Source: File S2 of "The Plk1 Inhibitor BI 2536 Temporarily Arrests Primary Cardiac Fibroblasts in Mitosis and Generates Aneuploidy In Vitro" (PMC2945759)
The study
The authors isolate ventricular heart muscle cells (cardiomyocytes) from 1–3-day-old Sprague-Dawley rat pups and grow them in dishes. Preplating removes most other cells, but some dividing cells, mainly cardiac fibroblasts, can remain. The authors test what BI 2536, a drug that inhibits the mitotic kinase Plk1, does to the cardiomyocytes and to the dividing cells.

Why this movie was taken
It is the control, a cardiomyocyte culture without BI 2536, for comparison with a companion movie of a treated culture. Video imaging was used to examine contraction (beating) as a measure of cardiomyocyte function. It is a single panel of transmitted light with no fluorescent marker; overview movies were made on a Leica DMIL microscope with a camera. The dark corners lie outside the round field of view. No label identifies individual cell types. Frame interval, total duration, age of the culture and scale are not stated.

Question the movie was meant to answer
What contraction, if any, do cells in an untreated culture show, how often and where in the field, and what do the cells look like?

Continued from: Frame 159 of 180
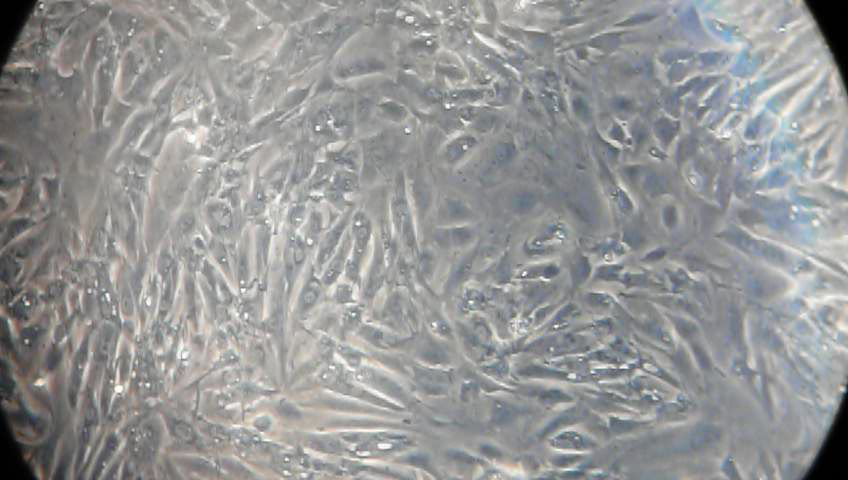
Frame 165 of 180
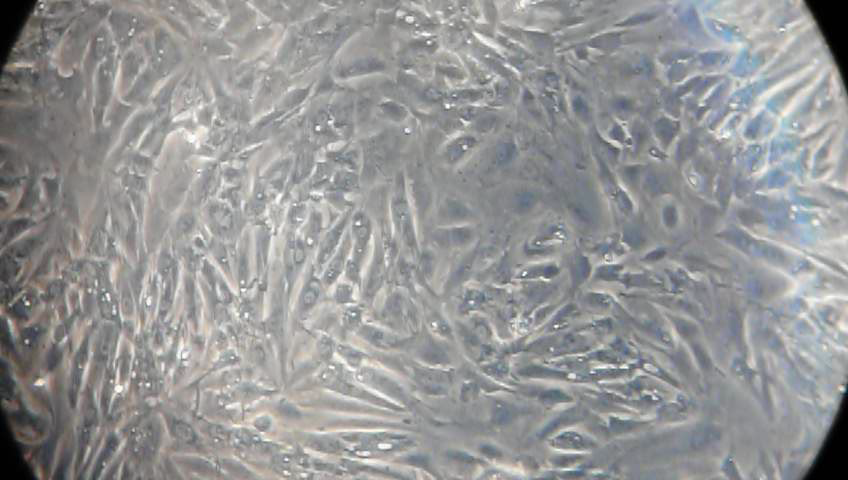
The sheet passes from peak contraction into relaxation. The clusters stay at their shortest until about frame 162 and then begin to lengthen, giving back about a third of their displacement by frame 165. The slender cell beside the broad cell and the cells just below the small dark cell take part. The broad cell's oval nucleus does not.

The short hold at the peak is the balance between cycling cross-bridges and the elastic load, and its end probably marks the point where falling calcium no longer sustains enough attached myosin. Lengthening starts across the field within a few frames, as expected if every cluster was excited at nearly the same moment and each runs its own calcium removal afterward. Cells that lie against one another inside a cluster cannot be separated into active and passive by motion alone, because a contracting myocyte drags a fibroblast attached to it. The control continues to show effective, reversible contraction.

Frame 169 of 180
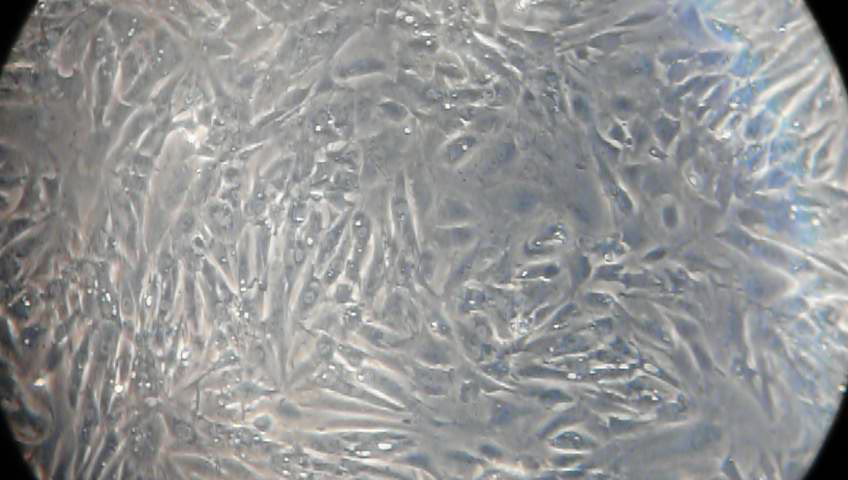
The sheet relaxes quickly from its third beat. The clusters pass half-relaxation at frame 166 and retain less than a fifth of their shortening by frame 169. The spindle bundles and the fan at the field's edge move back outward, and the broad cell and the angular cells above it remain where they were.

The stroke lasted about twelve frames above half its height, nearly the same as the two before it. A steady duration alongside uneven intervals separates two processes: the timing of the trigger varies, while the contraction it sets off is stereotyped. That fits a system in which pacemaking depends on slow, noisy drift in a few leading cells, and the twitch depends on calcium release and removal in every excited myocyte. The recovery also shows that the cells remain able to pump calcium down promptly after a contraction, although calcium itself is not imaged here.

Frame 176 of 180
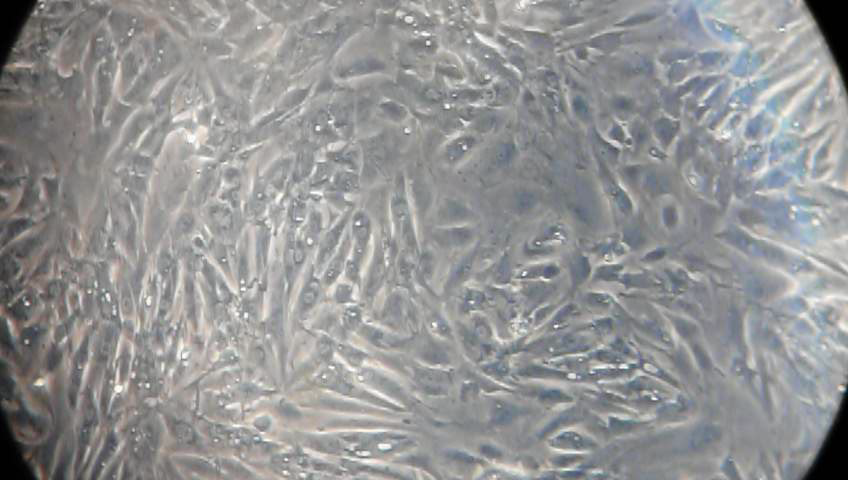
The sheet completes the tail of its third relaxation. The clusters creep outward from less than a fifth of their peak shortening to about one twentieth by frame 176. The granule-bearing cells and the fan at the field's edge settle back to their resting positions. No new beat begins.

The slow tail again probably combines the last calcium removal with viscoelastic recoil of neighbours that were stretched. Three full contractions, with onsets 50 and about 69 frames apart, now give the rhythm of this field: spontaneous, shared across distant clusters and somewhat irregular. The number of frames per second is not stated, so this is a rate per frame count and not yet beats per minute. The sheet keeps its shape after each beat, without detachment or progressive retraction, so attachments and contractile cells both appear intact over this short recording. What it cannot show is cell identity, which would need a sarcomere marker matched to this motion.

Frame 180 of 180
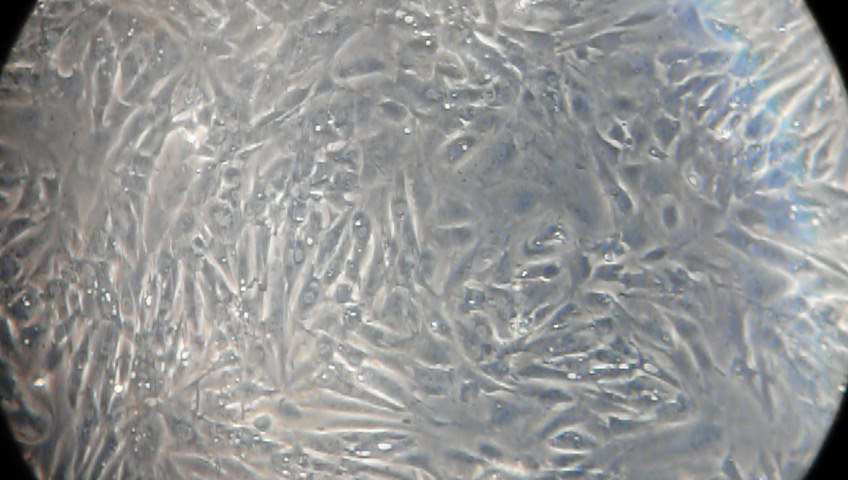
The sheet ends the movie at rest. The clusters keep only the last trace of their shortening over these four frame steps and start no further beat, so recording stops early in a diastolic pause, about 27 frames after the third onset.

The control therefore shows a spontaneously beating culture: the end of one contraction and three complete ones, each recruiting about two-fifths of the field almost at once. Shortening is quick, relaxation slower, and displacement and duration nearly constant, while the two complete intervals differ. Such behaviour points to cardiomyocytes coupled well enough to share a trigger, set among broad cells that do not visibly contract and may be fibroblasts or firmly spread myocytes. Excitation–contraction coupling works here without drug, which makes this a usable baseline for BI 2536. One field with two intervals is still too little to define a normal rate or its variability.

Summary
This untreated culture beats spontaneously. The sheet is relaxing from a contraction when recording begins (frames 1–10), then completes three full beats, with onsets at about frames 34, 84 and 153. In each, spindle-cell clusters across the field shorten abruptly and draw neighbours inward, peak at about frames 40, 90 and 159, and relax to rest by about frames 55–60, 105–110 and 176. Most of the shortening takes about three frames, and the matching relaxation takes eight to nine. That fits fast calcium entry and release followed by slower calcium removal, although calcium was not imaged.

About two-fifths of the field moves with each beat, and almost the same cells move the same way each time. Distant clusters start within about two frames of each other, so they probably share an excitation passed through gap junctions. Broad, thin cells between them, including the one with the prominent oval nucleus, hardly move. Displacement and duration stay nearly constant, but the intervals lengthen from 50 to about 69 frames. The sheet stays attached, without mass rounding or detachment.

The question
The movie answers this largely. Cells contract spontaneously and repeatedly: three complete beats and the end of another in 180 frames, 50 and about 69 frames apart. Contraction occurs in clusters across the whole field, strongest in the dense spindle-cell bundles, and skips the broad, thin areas. The cells are elongated or broadly spread, many with granules, in a nearly confluent sheet. The rate in beats per minute is not established, because no frame interval is given. At 25–30 frames per second, a guess, it would be roughly 22–36 per minute. Published neonatal rat cultures range from about 42 [PMC5017731] to 129 [PMC3440323]. Two intervals cannot define the variability. Without a marker, myocytes and fibroblasts are separated only by whether they move, and a passive cell can be dragged. The companion BI 2536 movie also beats, with onsets about 45 and 58 frames apart, and contains many rounded cells that are absent here. One field each cannot establish a drug effect on rate.

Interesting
1. The interval grows while the twitch stays the same (about 11–12 frames above half height). This suggests that the trigger varies and the contraction it sets off does not. The pattern is clear but rests on two intervals. Longer recordings with voltage dye, with and without an HCN or sodium-calcium exchange blocker, would show what times the trigger.

2. Still, broad cells lie among contracting clusters that nevertheless beat together. They could be fibroblasts that conduct or load the excitation, well-spread myocytes that barely shorten, or bystanders that it bypasses. The difference in motion is clear, but identity is uncertain. Calcium imaging of this field, followed by cardiac troponin T, vimentin and connexin 43 staining, would link identity to excitation.

3. Clusters relax at different speeds, and the order is similar from beat to beat. Fixed local differences in calcium removal, action potential duration or stiffness could explain it. The repeatability is well supported, but the cause is a guess. Simultaneous calcium and motion imaging, with partial SERCA inhibition, would test whether calcium removal sets the order.

